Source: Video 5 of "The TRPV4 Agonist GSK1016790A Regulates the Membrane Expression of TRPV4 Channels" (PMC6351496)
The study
The authors use TIRF microscopy, calcium imaging, BRET and surface biotinylation in HEK293 cells and human endothelial cells to ask how TRPV4, a calcium-permeable channel, moves to and from the plasma membrane, and whether its agonist GSK1016790A affects this.

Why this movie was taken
It is one of a set of conditions (untreated, agonist only, dynasore only, dynasore plus agonist). This one is dynasore only, with no agonist. Dynasore inhibits dynamin, a GTPase implicated in retrieving vesicles from the membrane. HEK293 T-REx cells stably express TRPV4 tagged with Venus, shown in grey; TIRF lights only a thin layer at the base of the cell, so bright signal is TRPV4-Venus at or very near the lower membrane. Single panel, live, 37 °C, 100x objective, acquired at 10 Hz; a title card comes first. Scale bar 5 µm. The printed clock reads 07:13 at the end (probably min:s). The paper does not state when dynasore was added relative to this recording.

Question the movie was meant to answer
With dynamin inhibited and no agonist, does the TRPV4-Venus signal near the membrane change over time, and if so how?

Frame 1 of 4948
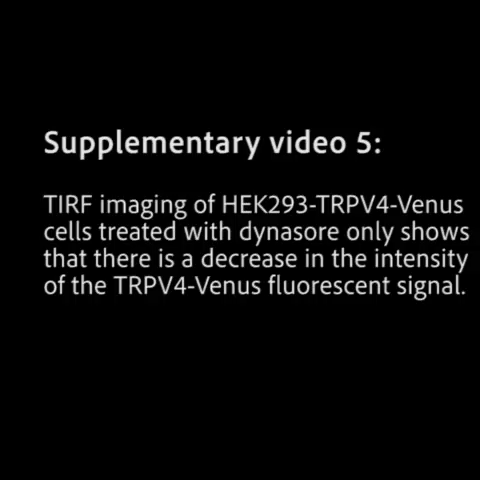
TRPV4 is a tetrameric cation channel that lets calcium into the cell, so the number of channels in the plasma membrane helps set how strongly a cell can respond to a stimulus. In many cells, that number reflects a balance: vesicles from the secretory and recycling pathways fuse and add channels, while endocytosis removes them. Dynamin supports removal by assembling around the neck of a budding vesicle and using GTP hydrolysis to help cut it free. Dynasore inhibits dynamin, though it is also known to affect membrane cholesterol and actin independently of it.

Here HEK293 cells carry TRPV4-Venus, and TIRF reports only channels in or just beneath the basal membrane. Without agonist, the experiment probes constitutive traffic. If delivery continued while dynamin-dependent retrieval was blocked, channels should accumulate or at least hold steady. A falling signal would instead suggest reduced delivery, dynamin-independent removal, movement of channels or membrane out of the thin lit layer, or Venus bleaching under repeated exposure.

No cell is visible yet, so the starting state of the channels is unknown. The title card says that TRPV4-Venus intensity decreases; that is the authors' conclusion, still to be checked against the cells, and a decrease alone would not identify its cause.

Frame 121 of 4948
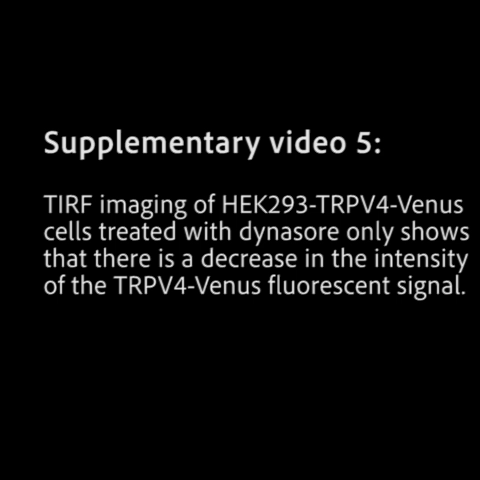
The cells have not appeared yet: the title card persists through this interval, so nothing can be said about how TRPV4 is behaving at the basal membrane, and the stated decrease in TRPV4-Venus remains the authors' claim. The first cell image will serve as the baseline, but it may not be an untreated one. Because the timing of dynasore addition is not given, dynamin could already be inhibited by then, in which case channel delivery and retrieval may have begun to shift before recording started. Dynasore is known from other work to act within minutes, so a recording of about seven minutes is long enough to catch a slow drift in channel number, though also long enough for Venus to bleach.

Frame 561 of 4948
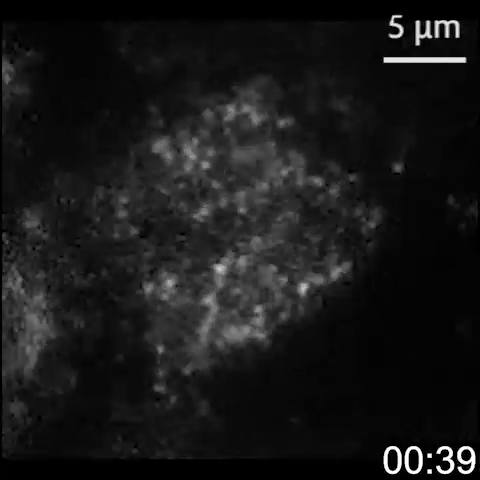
The cell holds its TRPV4 near the basal membrane unevenly, in many puncta and a few short curved strands over a dimmer haze. The puncta could be channel clusters in the membrane, endocytic pits or vesicles just beneath it. The strands may be tubular endosomes, ER lying close to the membrane or membrane folds; TIRF alone cannot separate these.

From 00:02 to 00:39 most bright sites keep their places, so the channels sit in a slowly exchanging pattern. Stable clusters would fit pits stalled by dynasore, but in endothelial cells channels are also pre-clustered in small islands (PMC5698423), and long-lived clusters would look the same. The finer puncta and a patch along the lower cell margin flicker within about a second with no lasting change; some of that is probably noise, so it is weak evidence of vesicle movement.

The cell's footprint barely changes, so it has not retracted. Its TRPV4-Venus signal falls by about a tenth, with no sign of net accumulation. Early bleaching could explain this, although the neighbouring cell's patch has hardly faded yet, perhaps because it lies at the edge of the lit field.

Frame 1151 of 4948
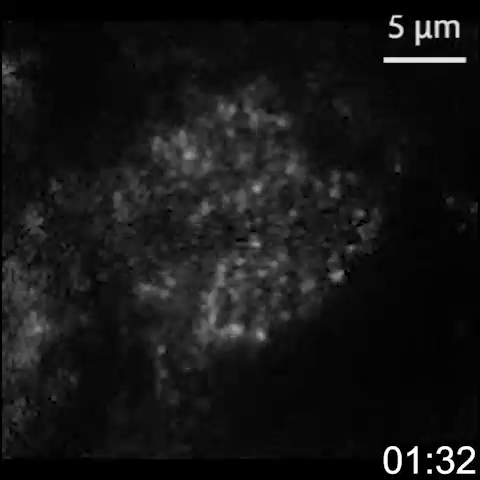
The cell is steadily losing TRPV4-Venus signal from its basal layer while keeping the layout of that pool. By 01:32 the signal has dropped about 15% from 00:39, roughly a quarter in all, without any sudden step, and the footprint still matches, so detachment or retraction is unlikely. The neighbouring cell's patch now fades too, by about a tenth over the same interval, which fits a shared cause such as Venus bleaching or the drug in the bath more than an event private to one cell. In the study's untreated movie another cell also loses about a fifth of its signal in 78 s, as this one does, so dynasore has not visibly changed the rate, though equal exposure is not stated.

The bright sites are largely those seen at the start, and the curved strand and the cluster-rich margin beside it persist. Stalled pits, membrane-anchored clusters or an adhesion-rich edge could each hold channels there. Fine puncta and beads along the strand differ from one view to the next, but much of that changes within a second and may be noise rather than traffic. Net accumulation, expected if delivery outpaced blocked retrieval, is still not seen.

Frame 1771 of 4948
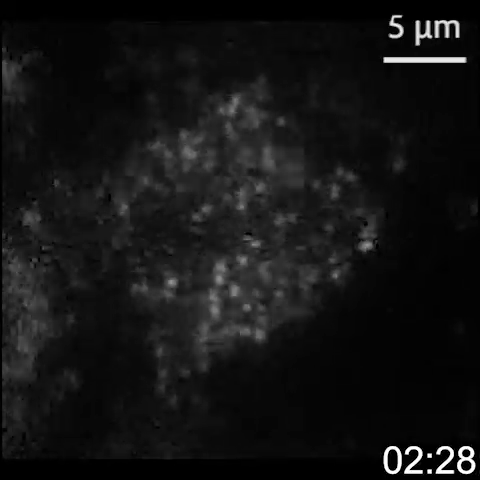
The cell's basal TRPV4 pool keeps thinning, by about 10% between 01:32 and 02:28, and haze and the brightest clusters dim in nearly the same proportion. Haze probably includes dispersed channels and deeper, out-of-focus ones, so preferential loss of free channels or preferential retention of clustered ones should have changed that proportion. A uniform fall is what bleaching would give; an even removal of channels from every part of the layer remains possible.

Individual sites still vary on top of the decline. A cluster site at the cell's side facing its neighbour brightens around 02:00, is brightest near 02:12, then weakens. A vesicle may have approached the membrane and left, or delivered channels that dispersed; without a resolved spreading flash, fusion is not shown. A pair of clusters at the far side margin is also bright by 02:28. The curved strand holds its place, as expected of an anchored or slowly exchanging structure. The footprint remains matched and there is still no net accumulation, so any continuing delivery is not visibly outpacing the loss.

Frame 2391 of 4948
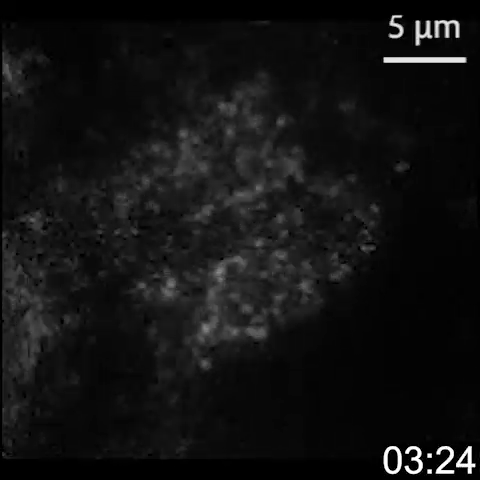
The cell goes on losing TRPV4-Venus from its basal layer, by roughly 12% between 02:28 and 03:24, and now has about 60% of its starting signal. Bright clusters and haze again dim nearly in step. Individual sites turn over slowly within that trend: the pair at the far side margin, bright at 02:28, weakens by 03:24, while a fine mesh still fills the same footprint. Such exchange, with no change in the overall balance, fits clusters that form and disperse or vesicles that come and go.

Two linear structures stay in place throughout the interval: the curved strand, and an oblique row of puncta across the cell's middle that follows the same line as at the start. Their apparent beads mostly change within a second and may be noise, so the lasting path is the firmer finding. Tubular endosomes, ER near the membrane or membrane folds could hold such a path.

A spot at the lower margin is more active, with brief flashes near 02:37, 03:00 and 03:06, suggesting a repeatedly used site or a structure that dips in and out of the lit layer.

Accumulation is still absent, and bleaching remains a sufficient explanation for the decline.

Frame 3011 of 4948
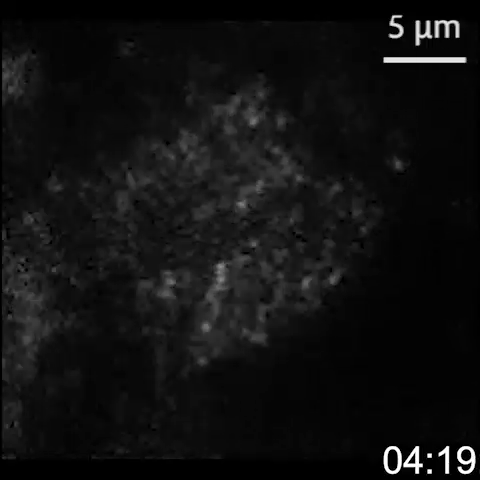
The cell still brings TRPV4-containing structures near its base under dynasore, while the basal pool thins by a further 11% or so. Beside the curved strand, a compact punctum absent at 03:24 appears by about 03:30 and stays nearly in place to about 03:55, then returns intermittently there until about 04:05 and is no longer separate by 04:10. A vesicle or endosome that docked for about half a minute would fit; so would a cluster that assembled and dispersed, or a carrier that left the lit layer. Such a dwell suggests tethering, but with no spreading flash it does not show channel insertion, and one punctum cannot show that dynamin was blocked.

The lower-margin site flashes again, briefly becoming one of the brightest spots in the cell at 04:03. That flash is nearly as bright as this site's first ones, although the pool has lost almost half its signal. Channels arriving from deeper in the cell, where the Venus has seen less light, would do this; so would denser cargo.

The curved strand and the oblique row keep their paths, and the footprint is unchanged. Traffic near the membrane therefore continues without visible net gain, and bleaching still cannot be separated from channel loss.

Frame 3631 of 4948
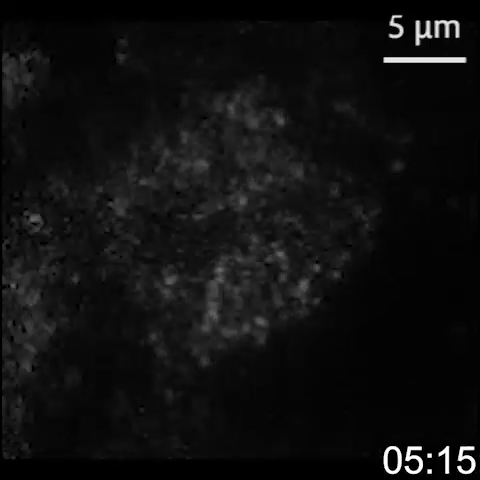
The cell keeps a small set of TRPV4-rich sites near its base while the pool as a whole thins at an unchanged fractional pace, losing another 11% or so by 05:15. A constant fraction lost per minute is how first-order bleaching behaves; it gives no hint yet that delivery and removal are coming into balance.

The curved strand stays on its path throughout, brightest at its inner end, where it bends toward the cell's middle along the edge of a dimmer central zone. Its dim and beaded moments are brief and may be noise. A tubular compartment could lie there, but its position along that edge also fits a membrane fold or a border where the base lifts from the glass. Two cluster sites, one on either side of the strand, remain recognizable at 05:15. Such persistence fits anchored channels or stalled pits, and cannot distinguish them.

Short-lived spots add to this. The lower-margin site flashes at about 04:27, 04:42 and 04:53, and a compact spot lights up a few micrometres outside the opposite margin at 04:41 and again around 04:52. The first suggests repeated visits to one site; the second may lie in a thin process of this cell or its neighbour.

Neither the cell nor its neighbour shows sustained accumulation.

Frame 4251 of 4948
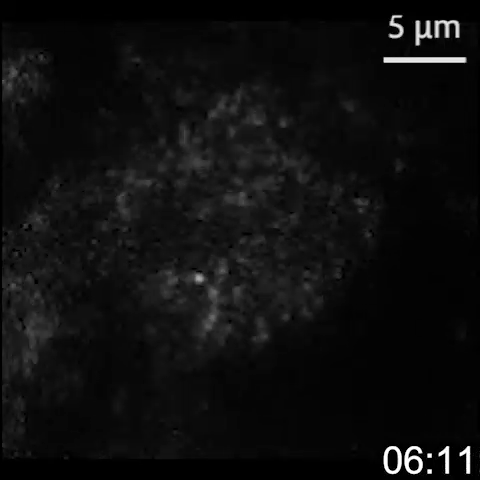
The cell still brings TRPV4-bearing structures close to its basal membrane after more than six minutes, although the pool as a whole dims by another 10%. Beside the inner end of the curved strand, a compact punctum lies almost against the strand at 05:42. By 05:52 a punctum sits a little over half a micrometre farther away, at a site that was empty before, stays there faintly at 06:02, and at 06:11 is the brightest spot in the cell. If it is one structure, a vesicle may have left the strand, paused and moved deeper into the evanescent field; channels clustering at that site or a second carrier arriving would look the same.

Along the lower margin, one cluster brightens from about 05:48 to 05:53 and the recurring spot beyond it flares from 05:53 to 05:57, again without a visible spreading phase that would show fusion. The strand persists, but the cluster on its margin side weakens from about 05:44 and is dim by 06:11, so long-lived sites are not permanent, which argues against all of them being permanently stalled pits. These bright arrivals are local and produce no net gain; bleaching still suffices to explain the decline.

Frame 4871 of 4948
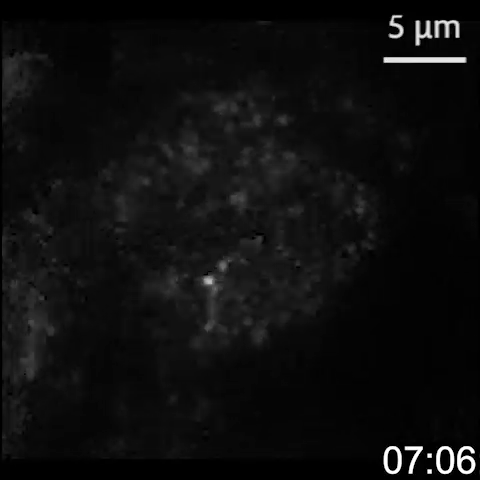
The cell keeps one TRPV4-rich structure at its base for nearly a minute while the wider pool thins by about 5%, less than in earlier intervals. The bright punctum stays put from 06:11 to about 06:27, shifts about half a micrometre back toward the strand within two or three seconds, to where a punctum lay at 05:42, then holds there through 07:06. A vesicle or endosome that was moved and then tethered would fit; the quick shift makes a single fixed channel cluster less likely, although a second carrier could have replaced the first. At 06:40 it is almost as bright as the brightest clusters were at the start, while its surroundings have lost about 60%, so its Venus may have come from deeper in the cell and seen less light, or its channels are densely packed. Signal that persists without spreading gives no sign that its channels were inserted.

The recurring lower-margin site flashes again at 06:17–06:23, 06:33, 06:43–06:52 and 07:02, and the spot outside the opposite margin relights at 06:34–06:36.

Near the recording's end, the footprint and strand persist and basal TRPV4-Venus has fallen gradually, with no net accumulation. This agrees with the title card's decrease, but without a bleaching control it cannot show that channels left the membrane, and the continuing movement does not tell us how completely dynamin was blocked.

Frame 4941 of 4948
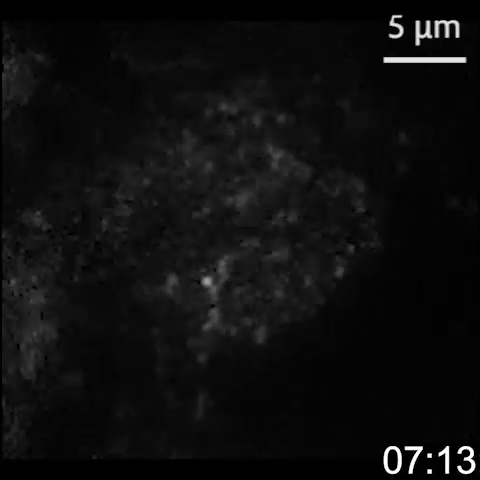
The cell's basal TRPV4 pool shows no net change beyond about 1% over these last seven seconds, so the recording ends without the accumulation expected if delivery had outpaced blocked retrieval. The bright punctum holds its place beside the strand to 07:13, extending its stay at this spot to about three quarters of a minute. That fits a tethered vesicle or endosome, though a stalled pit or anchored cluster now sitting there would look the same.

The strand beside it is nearly continuous at 07:06 and 07:13 and beaded in most views between, always on the same path. A pattern that switches within a second may be noise as easily as cargo shifting within a tubule, so it is not evidence of new channels arriving. A few micrometres outside the lower margin, a faint spot that appeared shortly after 07:00 remains in most views and looks drawn out into a short streak at 07:13, perhaps a carrier or a thin process.

Over the whole recording, basal TRPV4-Venus falls by about 60% while local movement continues. Reduced delivery or dynamin-independent removal could explain this, as could bleaching. The untreated cell of the same study fades at a similar rate over its 80 s, so the fall need not be due to dynasore.

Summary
TRPV4 admits calcium. In many cells, its number at the plasma membrane depends on delivery by vesicle fusion and removal by endocytosis, which dynamin can assist by cutting vesicle necks. With dynasore and no agonist, the HEK293 cell held TRPV4-Venus near its base in puncta, strands and haze. This pool lost about a tenth of its signal by 00:39, a quarter by 01:32, 40% by 03:24 and nearly 60% by 06:11. It lost a fairly constant 10–15% of what remained in each interval of about 55 s, then about 5% in the last. Clusters and haze dimmed in nearly the same proportion, and the footprint did not shrink or shift.

The layout changed slowly: most bright sites, a curved strand and an oblique row of puncta kept their places for minutes. Against this, a punctum stayed beside the curved strand from about 03:30 to 04:05. Another appeared away from the strand by 05:52, moved about half a micrometre back at about 06:28 and remained there to 07:13. One lower-margin site flashed repeatedly. These probably include tethered vesicles or endosomes, but no spreading flash showed channel insertion.

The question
The signal changes: basal TRPV4-Venus falls gradually by about 60% over seven minutes, with no net accumulation, in agreement with the title card. The movie answers the descriptive question clearly for this cell, but its mechanism only in part. Steady fractional loss, equal in clusters and haze, is what bleaching would give. The untreated cell in the study's control movie loses about 19% in 78 s, against about 21% here, so the movie gives no sign that dynasore causes the fall or slows it. Equal exposure is not stated, however, and this is one cell of each. The neighbour also fades, by about half, with a later start; its place at the edge of the field may mean less light. In the dynasore-plus-agonist movie the signal drops much less over four minutes, but its display is partly saturated and its background rises, so the two cannot be compared directly. Reduced delivery, dynamin-independent removal or movement out of the lit layer could still contribute, and bleaching could hide a gain. A bleaching control and the time of dynasore addition are needed.

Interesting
1. The curved strand keeps its path throughout the recording. It could be a tubular endosome, ER near the membrane, or a membrane fold. I am confident it persists, but unsure what it is; its apparent beading changes largely within a second and may be noise. Two-colour TIRF with endosome, ER and plasma-membrane markers would distinguish these.

2. Late arrivals are bright. The punctum beside the strand at 06:40 nearly matches the brightest clusters at the start, although the pool has lost about 60%. It may carry Venus from deeper in the cell that has seen less light, which would mean traffic into the lit layer continues while resident Venus bleaches; dense packing is the alternative. Confidence is moderate. Bleaching the basal layer and watching recovery would test this, and a pH-sensitive tag on an extracellular loop would report fusion.

3. One lower-margin site flashes repeatedly (for example 02:37, 03:06, 04:03, 04:27, 04:42, 05:55 and 06:43–06:52), each time for about one to several seconds, and its peaks fall less than the pool does. It may be a repeatedly used docking site, or a structure dipping in and out of the lit layer. I am confident it recurs at one place, with low confidence in the cause. A faint spot and streak a few micrometres farther out near 07:13 may lie in a thin process; a membrane dye and an actin marker would show whether one is present.

